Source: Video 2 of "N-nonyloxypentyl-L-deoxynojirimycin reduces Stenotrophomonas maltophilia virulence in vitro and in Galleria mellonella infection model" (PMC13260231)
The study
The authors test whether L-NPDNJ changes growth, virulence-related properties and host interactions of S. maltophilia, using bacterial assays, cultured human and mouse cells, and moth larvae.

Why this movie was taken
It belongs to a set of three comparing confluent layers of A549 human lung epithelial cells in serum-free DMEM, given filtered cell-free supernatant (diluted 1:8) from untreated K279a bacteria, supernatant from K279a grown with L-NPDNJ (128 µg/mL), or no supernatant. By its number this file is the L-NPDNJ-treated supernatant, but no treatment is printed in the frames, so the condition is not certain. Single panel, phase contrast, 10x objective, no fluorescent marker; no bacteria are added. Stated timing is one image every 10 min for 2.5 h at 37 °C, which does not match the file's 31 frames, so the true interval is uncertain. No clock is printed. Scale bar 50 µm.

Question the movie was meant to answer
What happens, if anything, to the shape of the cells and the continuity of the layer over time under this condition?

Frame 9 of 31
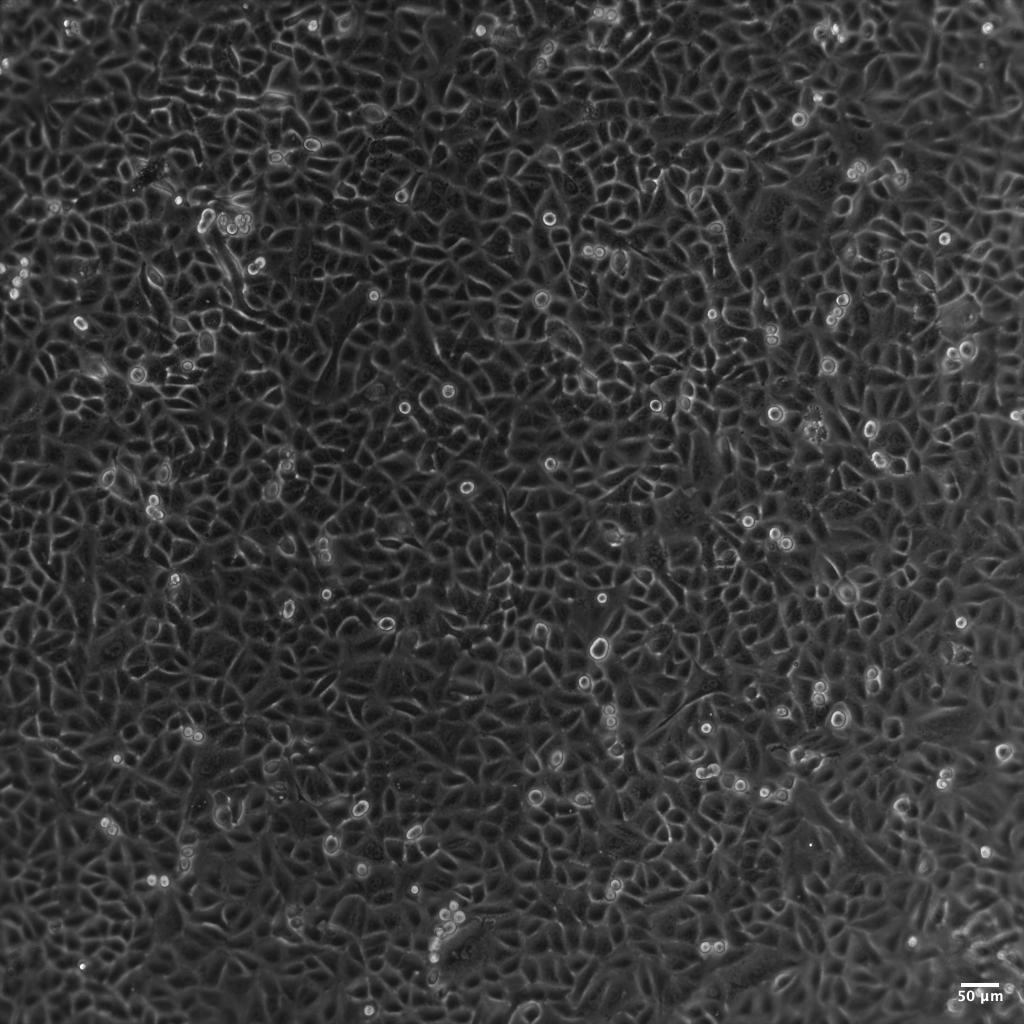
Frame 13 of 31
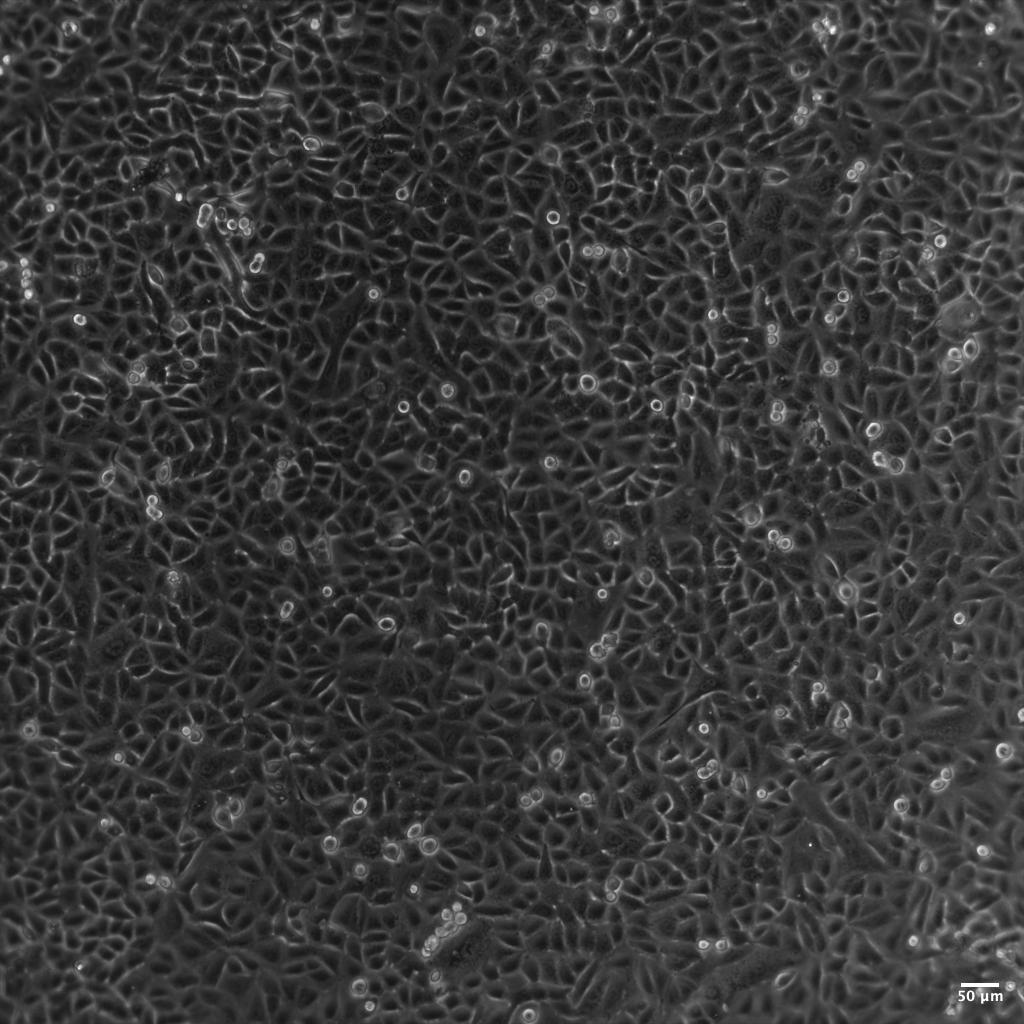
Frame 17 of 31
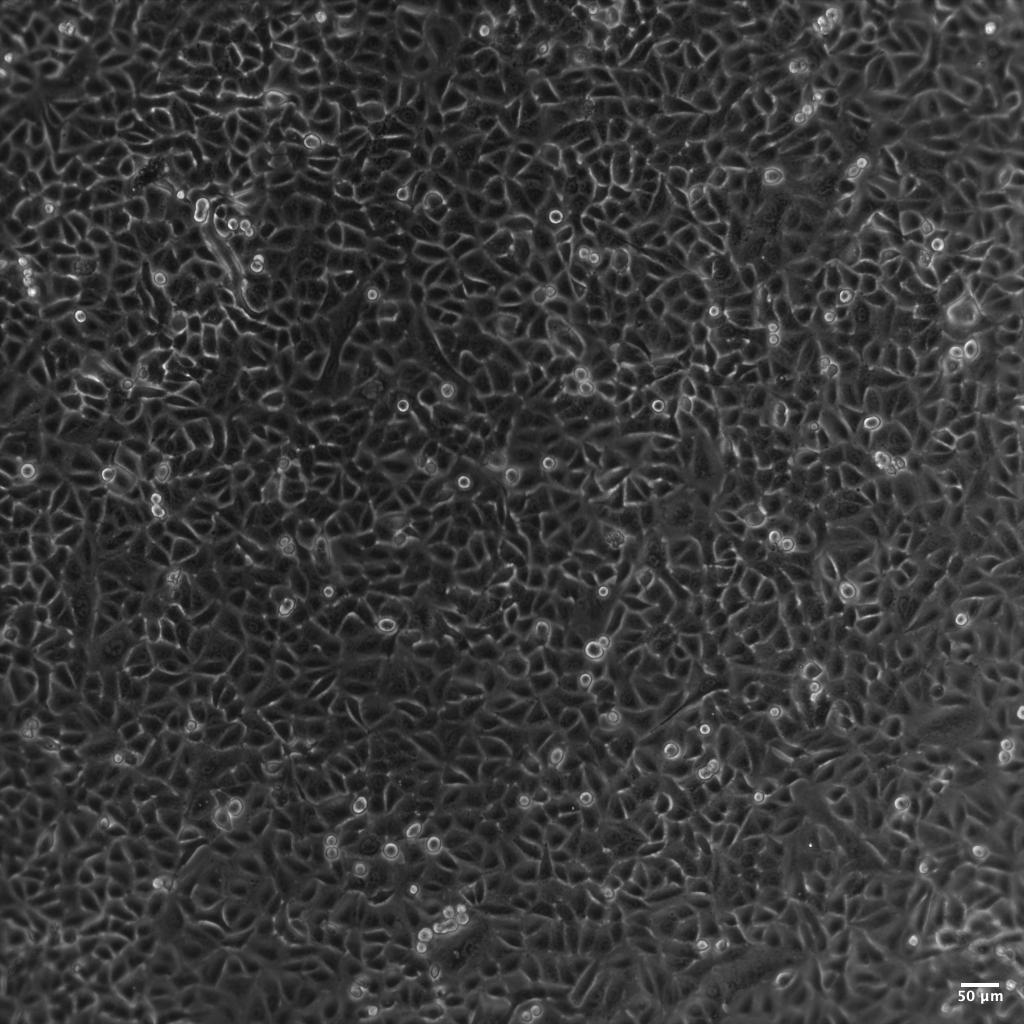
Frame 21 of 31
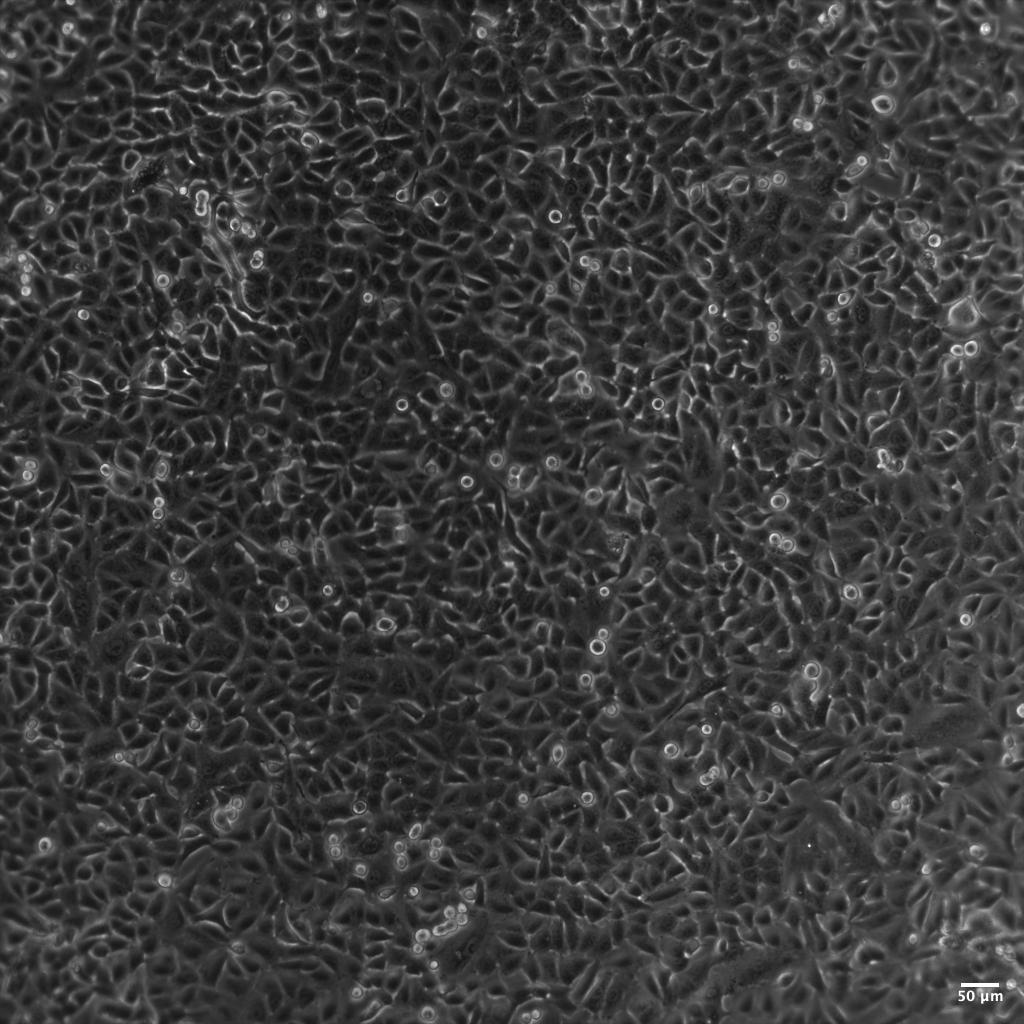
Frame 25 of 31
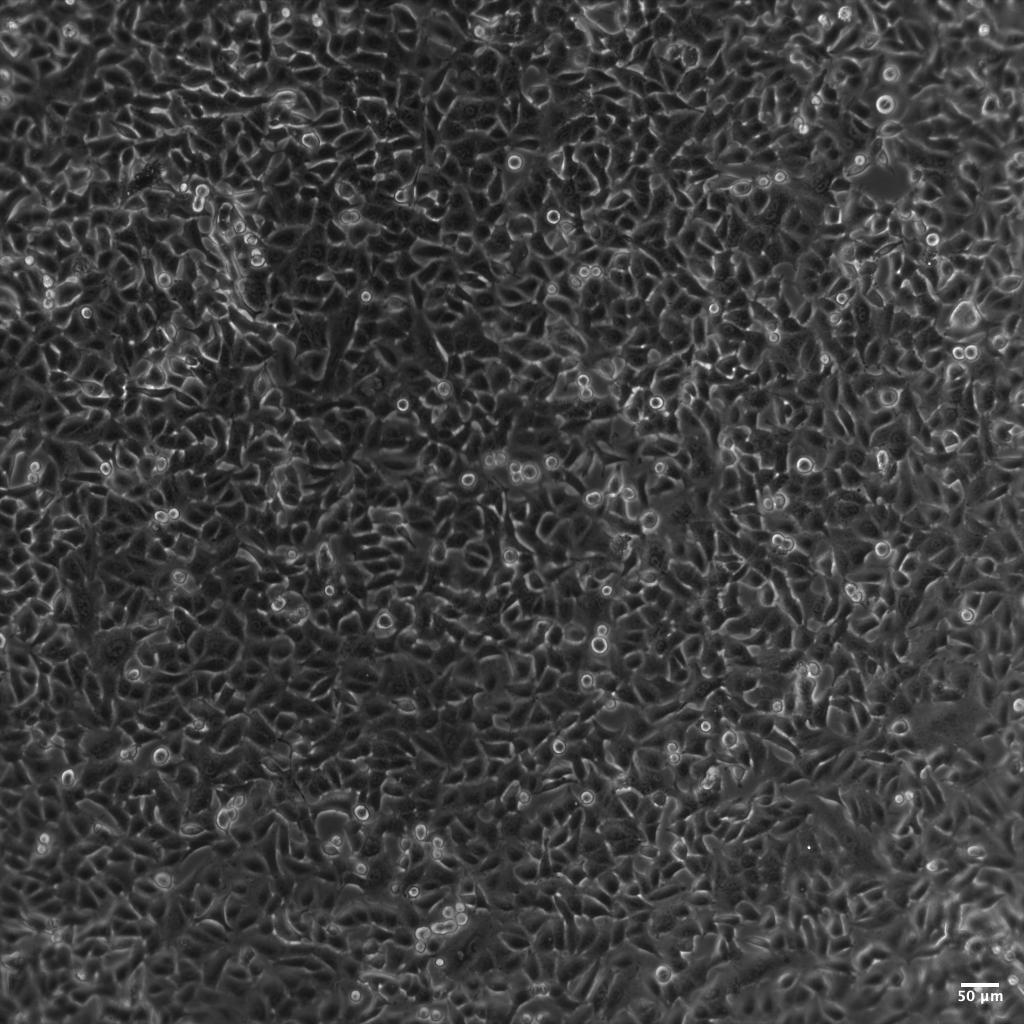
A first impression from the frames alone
Daughter cells take longer to respread, possibly before the sheet visibly fails. Seen: the frame 11 pair flattens and loses its bright rims by about frames 16-18. The frame 24 pair is still two smooth, touching bodies at frame 31. The frame 8 pair stays rounded and shrinks over more than 15 frames instead of spreading. Established: daughters must build new integrin adhesions to respread, whereas interphase cells can rely on adhesions already made. Inference: respreading may report damaged matrix or adhesion earlier and more sensitively than gaps do. If so, division persists but re-attachment fails, which would help explain why round pairs accumulate late. Only a few pairs were compared, and the frame 8 pair may be dying.

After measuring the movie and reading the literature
Daughter cells stay round under bacterial supernatant
In the three fields filmed, freshly divided lung cells more often stayed round for several frames in bacterial supernatant (36 of 43 pairs in this movie) than without it (15 of 41); whether this comes before damage to the layer, and why, is not settled.

What could not be tested comes first: there is one field per condition, and no viability, matrix or adhesion marker. The claim of progressive slowing specific to this movie came out unproven.

A dividing lung cell rounds up, splits, and must flatten both daughters again. The first reader described three pairs: one flat within about six frames, one still round at the end, and one small pair that never spread. All three descriptions hold. I then collected divisions in all three movies and scored 107 with labels hidden, although I had already seen the unblinded strips.

Seven frames after the last single-cell image, at least one daughter was still round in 36 of 43 pairs here, 14 of 16 in untreated supernatant and 15 of 41 without supernatant. The effect remained after adjusting for metaphase brightness and time, and after removing very bright, possibly dying sites. An automated brightness score agrees for this movie but not clearly for the untreated-supernatant movie (p=0.17).

Does it come before the sheet fails? Among divisions read by frame 15, long before gaps near frame 29, 14 of 19 pairs had a round daughter against 5 of 14 (p=0.040). This weakens to p=0.06-0.52 when the brightest sites are dropped, so it is a lead only. Does it worsen? The hand score rises with time here (rho 0.42, p=0.005), but not significantly more than in the control, not in the other supernatant movie, and not by the automated score, which instead rises in the control. Contraction of the whole sheet, visible as rising contrast from frames 12-15, could account for the late pairs.

Seen: more daughters stay round in the two supernatant fields than in the one field without. Untested: the cause. Weak integrin-matrix attachment is plausible, since daughters respread along adhesion-held fibres and bacterial proteases are reported to cut those links. Yet the treated supernatant reportedly lost skim-milk protease activity. A field difference remains possible.

The paper measures only cell-free area and calls this layer close to control; Figure 6F nevertheless shows rounded cells and small gaps. It does not mention divisions in the passages I read. The nearest opened paper, PMC7053507, shows the same supernatant rounding and detaching bronchial cells without following divisions; the new part is only the division counts. Replicate fields with a viability dye and a serine protease inhibitor would decide it.

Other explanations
1. Field or culture difference, not supernatant (about 25%). For: one field per condition, small metaphase brightness difference, automated difference already at t<=5. Against: similar cell-body counts, adjusted effect persists, both supernatant movies on the same side by hand score.
2. General contraction of the sheet, not a daughter-specific defect, explains the rise in main (about 45% as cause of the rise; compatible with the best explanation). For: contrast rises from frames 12-15. Against: some excess among divisions read by frame 15 (14/19 vs 5/14), though fragile.
3. Dying daughters supply part of the excess (likely for some). For: (773,332) shrinks, (901,805) becomes compact and very bright; dropping bright sites removes the early significance. Against: overall difference stays at p=0.003 or below after dropping up to 30% of sites. Brightness is only a proxy for death and is itself related to the outcome.
4. Normal variation: slow pairs exist in control, but 5/41 fully round against 18/43.
5. Serum starvation alone: shared by Video_3, so not the sole cause.

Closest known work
Nearest: PMC7053507 (opened). Same K279a supernatant insult: condensation, rounding, detachment of CFBE41o- cells at 16 h, prevented by PMSF; cites StmPr1 action on A549 integrin-matrix links. Differs: no divisions followed. Left as new: counts of daughters still round after division in supernatant versus none.
PMC7614879 (opened): same kind of readout, post-mitotic respreading by time-lapse; Ras accelerates it; no bacterial supernatant.
PMC10165398 (opened): Accutase-driven rounding versus mitotic rounding in HeLa; not respreading after division.
PMC10104879 (opened): mitotic cells reduce matrix adhesion and reassemble it after division; supports the premise.
DuMont papers not found in searches; known here only through citations.

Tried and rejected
Ring counter: weak agreement with hand score, no trend. Brightness rank: supports main vs control, but not Video_1 vs control, nor a trend in main; rises in control. Slope vs control: not significant. Position in field: no correlation. Density: no clear difference. Metaphase-brightness adjustment: effect kept. Dropping bright sites: overall effect and hand-score trend kept, early effect lost. Checks gave no output (presumed timeouts) and were rerun; a check stopped at a threshold error and its remaining tests were run in a check. Vetting of candidates was not blinded.

